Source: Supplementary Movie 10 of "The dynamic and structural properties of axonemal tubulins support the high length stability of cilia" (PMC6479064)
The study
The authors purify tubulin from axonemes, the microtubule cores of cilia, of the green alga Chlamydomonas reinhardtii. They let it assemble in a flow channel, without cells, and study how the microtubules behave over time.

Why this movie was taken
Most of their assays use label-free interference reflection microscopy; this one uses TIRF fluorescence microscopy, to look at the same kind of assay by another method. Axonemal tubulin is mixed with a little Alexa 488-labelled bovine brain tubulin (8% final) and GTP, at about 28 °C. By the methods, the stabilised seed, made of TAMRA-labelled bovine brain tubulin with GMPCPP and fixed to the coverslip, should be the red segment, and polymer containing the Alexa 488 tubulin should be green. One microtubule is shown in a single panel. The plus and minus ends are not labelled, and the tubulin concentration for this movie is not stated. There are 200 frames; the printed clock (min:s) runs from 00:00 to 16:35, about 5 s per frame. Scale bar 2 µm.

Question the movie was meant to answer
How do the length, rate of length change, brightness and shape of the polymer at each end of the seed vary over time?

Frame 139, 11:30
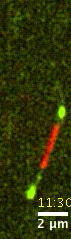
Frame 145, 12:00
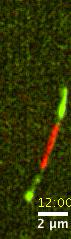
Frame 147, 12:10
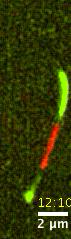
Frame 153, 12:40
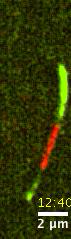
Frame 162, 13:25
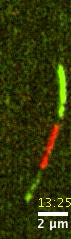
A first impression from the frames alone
Burst of very fast, moving-front growth along and then beyond the path of a thin remnant. Seen: after about a minute of near-constant reach, the bright Alexa 488 polymer goes from about 1.2 to 2.4 µm beyond the seed between 11:50 and 12:00 and to about 3.6 µm by 12:10. It then slows to about 2 µm/min and stalls by 12:40. The front advances about 0.6 µm per 5 s frame, near 7 µm/min, against this end's usual 0.5 µm/min. Known: 7 µm/min would be roughly 190 dimers/s for a complete 13-protofilament tube, and tubulin concentration and temperature should not change within seconds. Inference: tubulin probably fills in beside surviving protofilaments, where lateral contacts are available along the whole length, so the visible rate is a filling rate and not ordinary tip elongation. The tip also passes the last detectable reach of the remnant, so either a longer unseen remnant existed or a sheet elongates unusually fast. A stepwise front does not look like end-joining of a preassembled polymer, which would appear in one frame. Progressive settling of a lifted lattice onto the surface remains possible.

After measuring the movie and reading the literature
Fast microtubule regrowth along a leftover strand
After most of one microtubule end had faded to a thin curled strand, a bright new end swept outward along that strand about 25 times faster than its earlier growth and ran about 1 µm past the strand's visible tip; the paper already reports such fast growth and proposes that leftover protofilaments act as a template.

What could not be tested comes first: no colour swap shows that the burst stretch is new tubulin, no height measurement shows where the strand's outer part lay, and clipping and bleaching prevent a protofilament count. The mechanism is therefore inferred.

The burst itself is real, in one microtubule. Its upper end grew to about 2 µm over six minutes (about 0.28 µm/min), then faded to a dim strand with a sideways curl, while a bright stub of about 1.2 µm was rebuilt next to the seed. Within four 5-second steps the bright tip moved from 1.22 to 3.57 µm, at 6.4-7.6 µm/min, slowed for two frames and stopped near 4.0 µm. The edge stayed sharp and the filament did not appear all at once. There are no duplicate frames.

The inner half of the run follows the strand. Averaging frames 86-143 shows nothing beyond about 2.8 µm, so the front passes the visible strand by roughly 1 µm without slowing. In the last 25 seconds before the burst the strand's tip is near noise and one block farther out is marginally above it, so its final reach is uncertain.

Other movies help only in part. Abrupt extension or fast regrowth occurs in 4 of 4 axonemal movies opened, which were chosen by title, and not in the one bovine filament measured. A dim strand under the burst path is clear in 2 of 5 axonemal events (movies 10 and 5). In 3 of 3 cases with a visible strand the bright polymer ends beyond it. In two of those, Movie 9 and the last micron of Movie 5, the outer part looks partly like something landing: in Movie 9 a separate fleck appears ahead and joins two frames later. An interference bright-spot test for raised polymer gave mixed results across Movies 2-5.

My reading, at about 50%, is rapid filling beside a surviving sheet, part of it raised out of the TIRF field. Settling of lattice already built (about 28%) is a serious rival; movie 10's sharp, stepwise front fits it less well. The 190 dimers per second argument is weaker than it looks, since the paper's fluctuation analysis implies a larger gross arrival rate.

The main point is not new. The source paper titles this movie 'Fast growth phase', describes fast growth after catastrophe and along dim tips, and proposes templating by stable protofilaments. Left over are a speed and an overshoot from one event. Simultaneous TIRF and interference imaging at one frame per second, with a colour swap, would decide between filling and settling.

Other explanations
1. Settling of already built lattice from above the TIRF field (about 28%, raised). For: in Movie 9 a separate fleck appears ahead of the end (frame 174), both ends are bright with a dim middle (175), then the piece is complete (176), which is not a single tip front; Movie 5's last ~1 µm. Against, in movie 10: sharp front at near-constant speed over four frames, no fleck ahead, and an in-plane dim strand; at 0.28 µm/min 2.7 µm would need about 10 min, longer than the 4-5 min since the fade, unless raised growth was itself fast. Not excluded.
2. Fast tip growth of a sheet with no template over the last ~1 µm (about 12%). For: nothing clearly detected there and no speed change. Against: unusual rate (paper mean 0.15 µm/min), and Movies 5 and 9 show raised or curled structure in similar places.
3. End-joining of a preassembled polymer (about 7%; Movie 9's fleck allows it there). Against in movie 10: four successive steps, no arriving polymer seen.
4. Display, drift or frame-loss artefact (about 3%). Against: seed fixed, clock regular, no duplicates; clipping affects brightness far more than tip position.
The arithmetic of 190 dimers/s for 13 protofilaments is right but does not rule out tip growth: the paper's fluctuation analysis gives a plus-end arrival rate of about 348/s, though its authors offer templated growth as an alternative reading of that number.

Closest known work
PMC6479064 (source paper, opened): same phenomenon, same movie, same explanation. Left over: a measured speed and the ~1 µm overshoot, from one event. PMC12228683 (opened, keyword passages only): MAP6d1 recruits tubulin onto an A-tubule lattice to make doublets; lateral addition on an existing lattice as here, but protein-dependent and not a tip burst. PMC9064298 (abstract opening only, not opened): larger IRM growth fluctuations with GTPase, linked to GDP on the elongating end. PMC7387542 (abstract opening only, not opened): growth by bent GTP-tubulin adding at curving protofilament tips.

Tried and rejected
Longer remnant: averaging up to 58 frames along the later path found none beyond about 2.8 µm; the 139-143 block is marginal. A faint fleck near row 15 is present from frames 1-20, so it is not the remnant's end. Duplicate frames: none. One-frame end-joining: rejected for movie 10 by the stepwise advance. Lattice amplitude: first script failed, replaced, rough because of clipping. IRM bright-spot test for raised polymer: mixed, not relied on. The IRM bright-threshold tracker gave spurious jumps and was set aside. Movie 9 reach is a straight-line distance and includes a separate fleck, so it is not a tip speed.

